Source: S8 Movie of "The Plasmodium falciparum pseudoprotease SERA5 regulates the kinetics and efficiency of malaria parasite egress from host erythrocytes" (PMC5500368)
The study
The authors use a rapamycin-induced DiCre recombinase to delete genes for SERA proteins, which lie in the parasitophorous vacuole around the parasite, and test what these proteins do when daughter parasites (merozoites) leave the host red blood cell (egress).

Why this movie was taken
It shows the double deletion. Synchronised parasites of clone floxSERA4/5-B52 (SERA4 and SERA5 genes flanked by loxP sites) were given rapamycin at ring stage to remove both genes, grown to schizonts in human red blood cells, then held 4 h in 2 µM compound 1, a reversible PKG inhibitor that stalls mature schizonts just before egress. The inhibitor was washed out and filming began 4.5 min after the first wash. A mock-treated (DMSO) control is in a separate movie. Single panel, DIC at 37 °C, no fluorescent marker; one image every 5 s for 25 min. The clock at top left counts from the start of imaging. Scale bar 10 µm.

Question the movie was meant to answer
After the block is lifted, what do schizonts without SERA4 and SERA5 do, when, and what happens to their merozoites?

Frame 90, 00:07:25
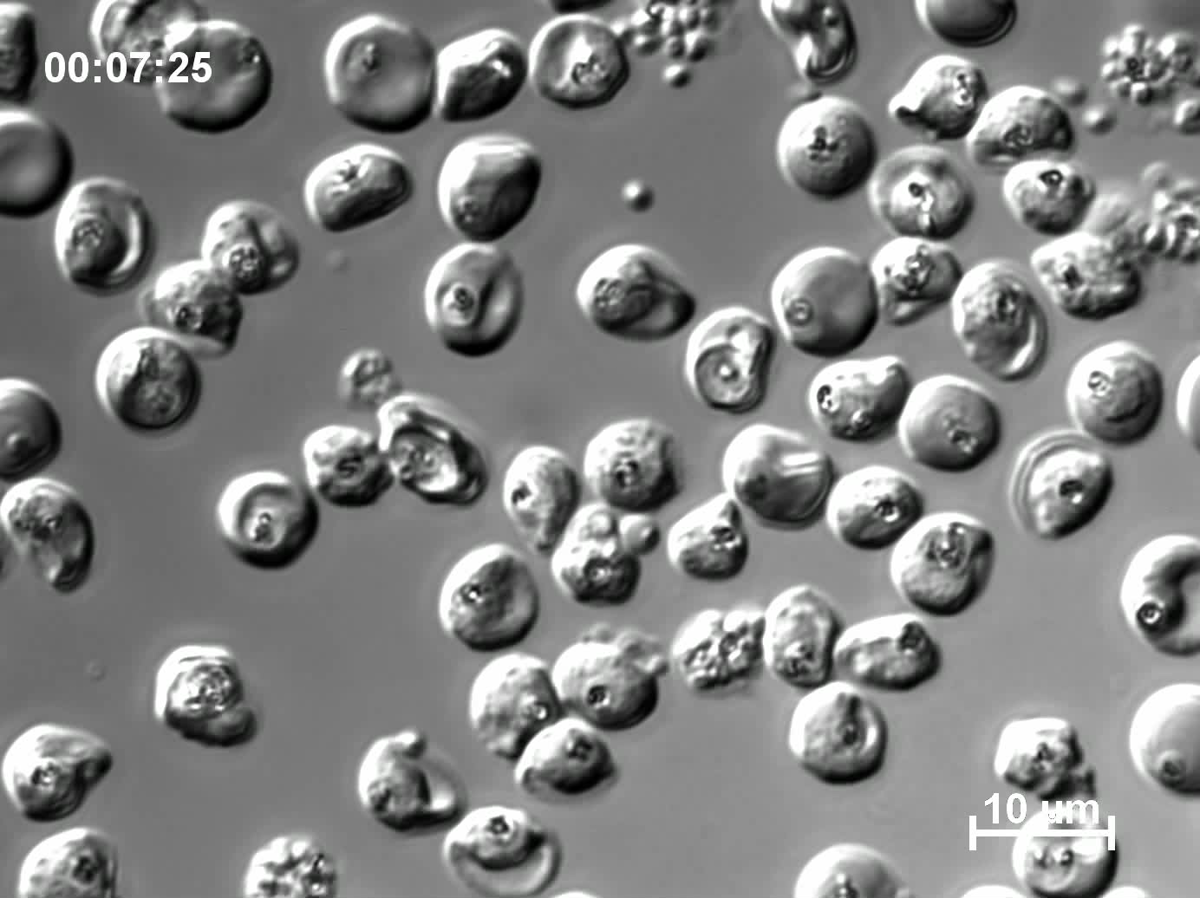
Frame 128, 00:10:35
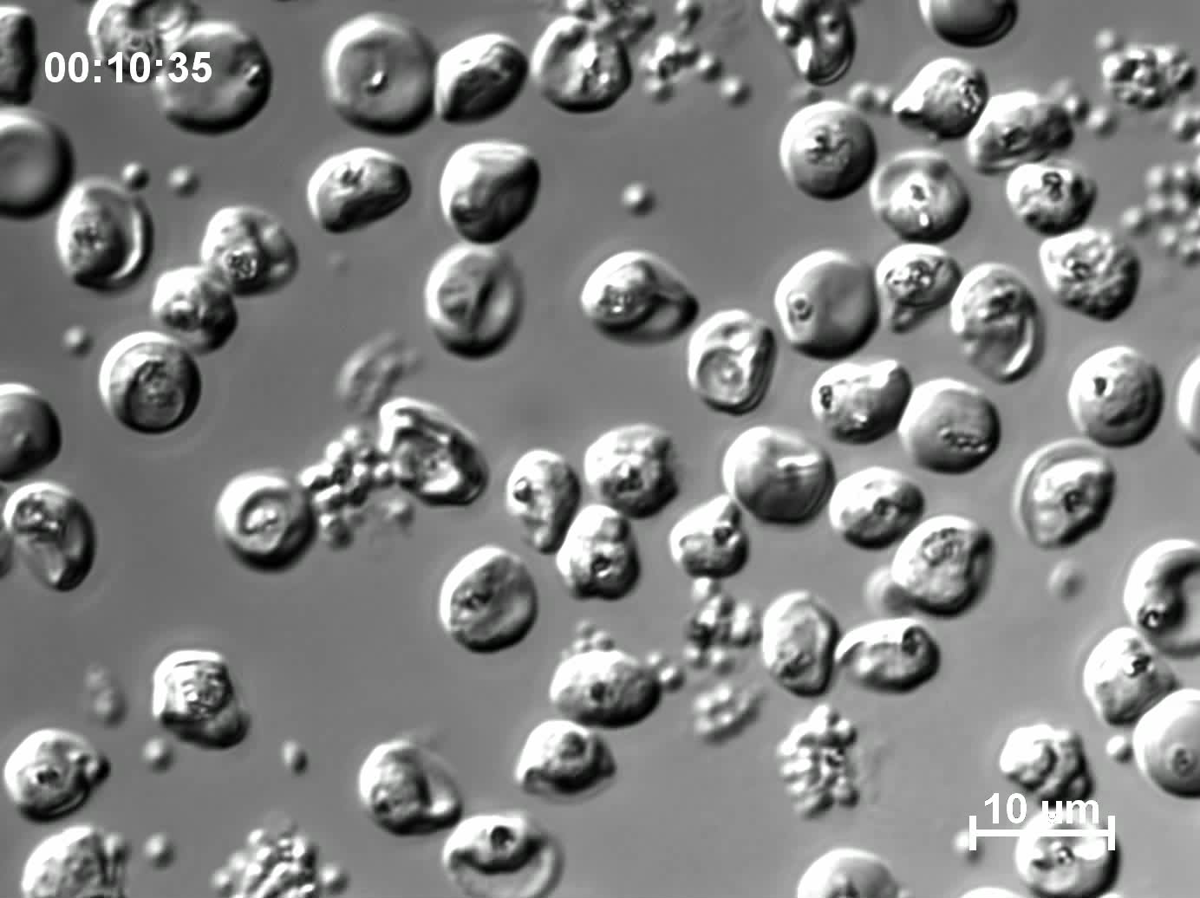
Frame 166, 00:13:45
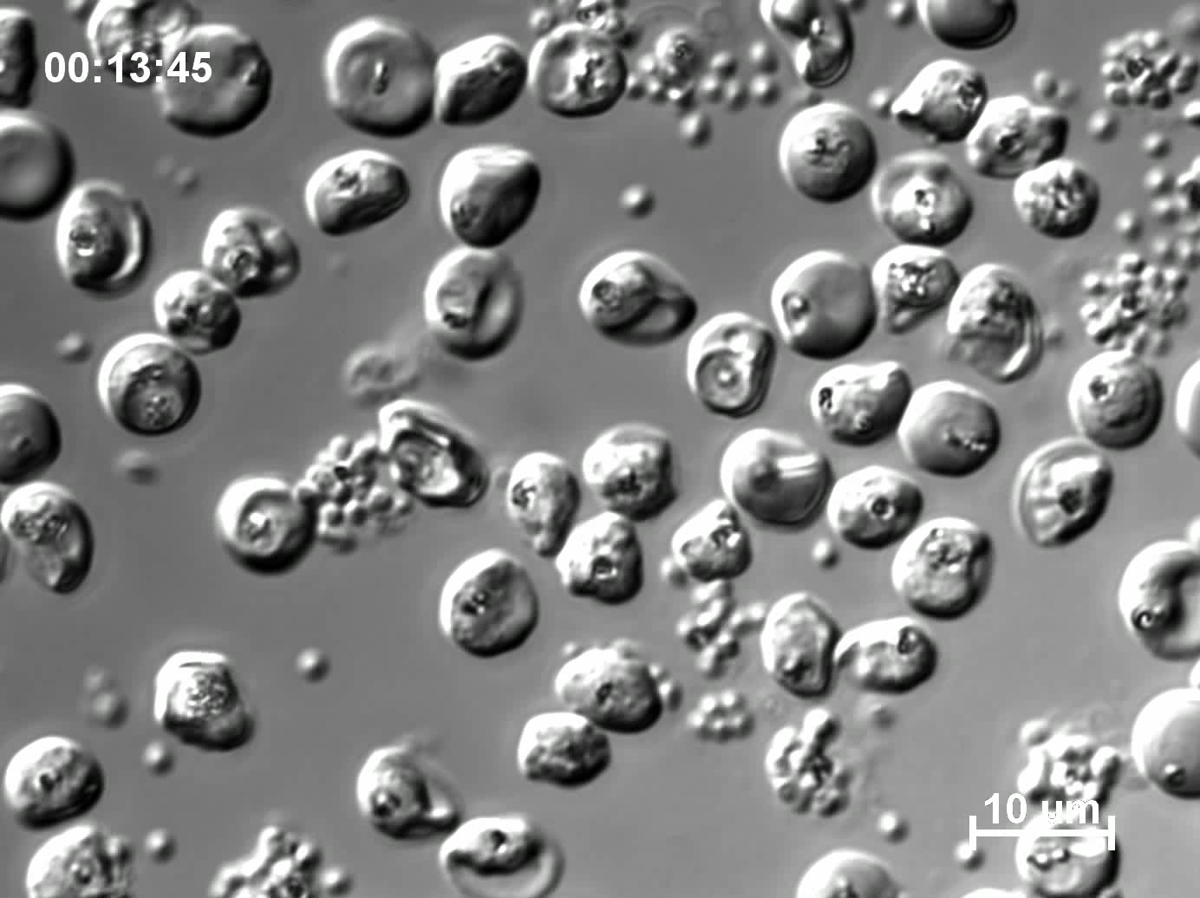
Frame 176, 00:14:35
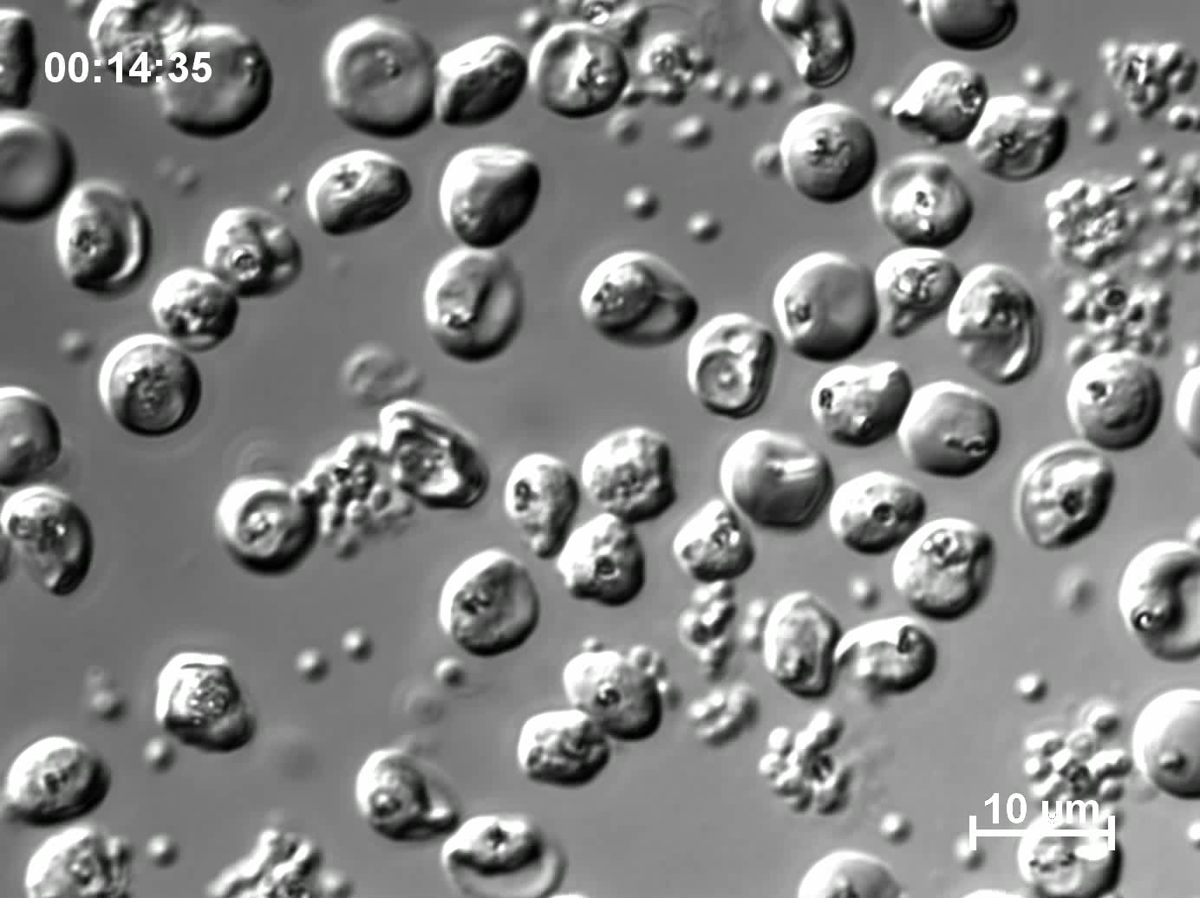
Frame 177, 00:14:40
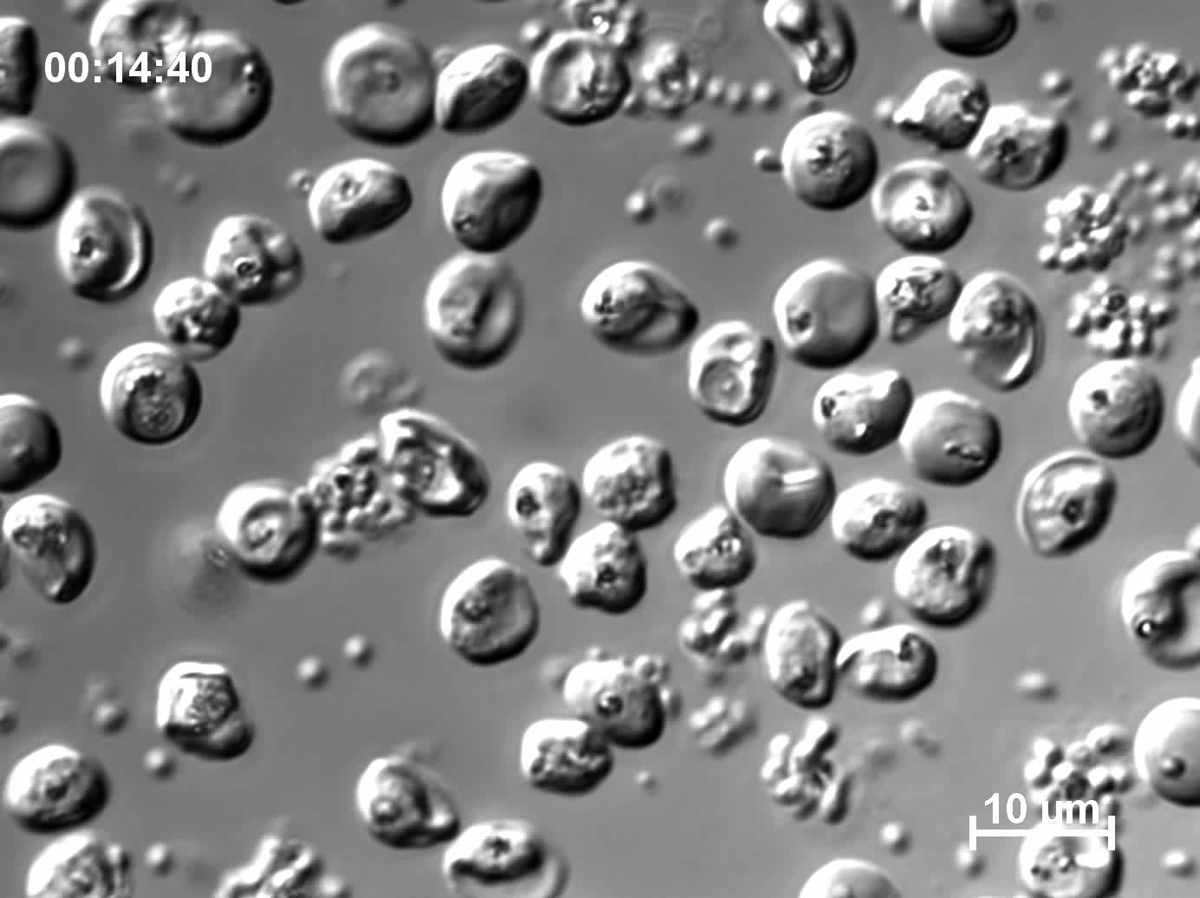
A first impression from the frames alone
One brood divides into coherent subgroups, at least one with no visible haemozoin. Seen: after opening, the merozoites spread and by about 00:09:00 form a group around haemozoin and at least one separate group without pigment. The separate group remains recognisable for minutes. Inference: attachment to the residual body cannot be the only tether. Local membrane pieces, incomplete separation between some merozoites, or sticky surfaces could hold a subgroup together. If SERA proteins help clear links between merozoites, this is where a failure would show.

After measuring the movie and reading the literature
One parasite brood splits; one group lacks pigment
In malaria parasites lacking two vacuole proteins, five or six daughter cells parted from one slowly opening brood as a clump with no visible pigment that lasted almost ten minutes, but a similar clump also formed in the untreated control, so it cannot be put down to the missing proteins.

What could not be tested comes first: there is no membrane label, no z-stack and no rate of such groups in mutant against control. The claim kept is one event, 1 brood of 1 followed.

When a malaria schizont bursts, its merozoites normally scatter. Without SERA5, or SERA4 and SERA5, rupture comes early and merozoites linger in clusters, which the authors attribute to trapping in partly ruptured membrane. The first reader saw one brood divide, with one part lacking haemozoin, the pigment that marks the residual body.

The division is real. The schizont opens at frame 89 and spreads slowly. A lobe at its lower edge moves off in frames 100-104, by roughly 2 µm by eye. It holds five or six merozoites in contact. The pigment remains in the upper group to the end. The free group is recognisable to frame 221, nearly ten minutes, then is crowded by a neighbouring brood. Consecutive frames 87-108 show no arrival from elsewhere. So a clump can persist without visible pigment in it, although a pigment-free fragment of residual body cannot be excluded.

The proposed link to SERA proteins is not supported. In the mock-treated sister culture S7, one clear group of about nine merozoites without visible pigment, later about six, also persists, partly behind the clock digits. Three other movies could not be scored for this.

Several measurements do not favour a tether. Pair jitter overlaps: median 2.2 px for lone merozoites and 1.6 px in the group, with ranges 0.8-4.7 and 0.8-6.3, and the group's step sizes are no smaller. Tracks are imperfect and favour lone merozoites that stay put. In S7, a few lone merozoites came to lie side by side simply by landing there. For some cohesion, the group turned from two rows into a rosette at frames 194-197 without breaking up. A faint film lies near the broods but is not seen around the free group. The paper shows host-membrane fragments on ΔSERA5 clusters.

I favour residual membrane and/or weak adhesion, about 0.7, without being able to separate them; passive settling, incomplete division and a hidden residual body remain possible. The nearest contrast I opened is the actin-1 knockout, whose merozoites stay joined to each other and to the food vacuole. What is left as new is a detail: one pigment-free subgroup of a known kind of cluster, not shown to depend on SERA4 or SERA5.

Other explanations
(1) Passive settling side by side with no tether: 0.15. For: pairwise-distance SD has median 2.2 px for 28 pairs of 8 lone merozoites (range 0.8-4.7) and 1.6 px for 10 pairs in the group (range 0.8-6.3), which overlap; step sizes also overlap (lone 0.6-3.6 px, group 2.0-3.7 px), so the group is not steadier. Against: the group changes shape together yet stays in contact. (2) Incomplete cytokinesis: 0.08. For: conjoined merozoites are known in the actin-1 knockout. Against: separate round outlines and rearrangement; a similar group in control S7. Needs electron microscopy, not available. (3) Hidden residual body: 0.06. One pigment clump is seen before rupture and it stays above; a pigment-free fragment of residual body would be invisible here. Needs a z-stack or label, not available. (4) Another schizont: about 0.01; consecutive frames 87-108 show no arrival.

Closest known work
PMC5500368 (source; opened, keyword passages and four figures): same clustering phenotype, attributed to residual membrane; what is left is only that one detached subgroup had no visible pigment. PMC5557482 (opened, keyword passages): actin-1 knockout merozoites stay joined to each other and to the food vacuole by plasma membrane; differs because the food vacuole is part of those clusters and division failed. PMC4608996 (opened, no match for cluster, clump or dispersal): no bearing established. PMC11414934 (opened, keyword passages): vacuole not fully ruptured and poor segmentation, a different defect. PMC3117855, PMC8479079, PMC8167364, PMC7363832, PMC5612957: search entries only, not opened.

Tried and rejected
Spot tracking: 12 lone seeds, of which 2 were lost at once and 2 tracked briefly, so the 8 usable ones favour merozoites that stay put; in the group, one track ended early and others probably swapped neighbours. Jitter therefore neither supports nor excludes a tether. Local-contrast test is confounded by defocus. Minimum and maximum intensity did not settle the absence of pigment. Sequential template match gave 0.886 for the free group, 0.720 for the pigment group and 0.98 for an intact cell; not specific to tethering. A mutant-versus-control count was not done. One S7 group was lone merozoites landing beside each other, which shows that settling alone can build small groups. Withdrawn: a 5 µm slide, a count of six or seven, and members 'shed' in S7 (they blur out of focus in frames 278-282, so departure is not shown).

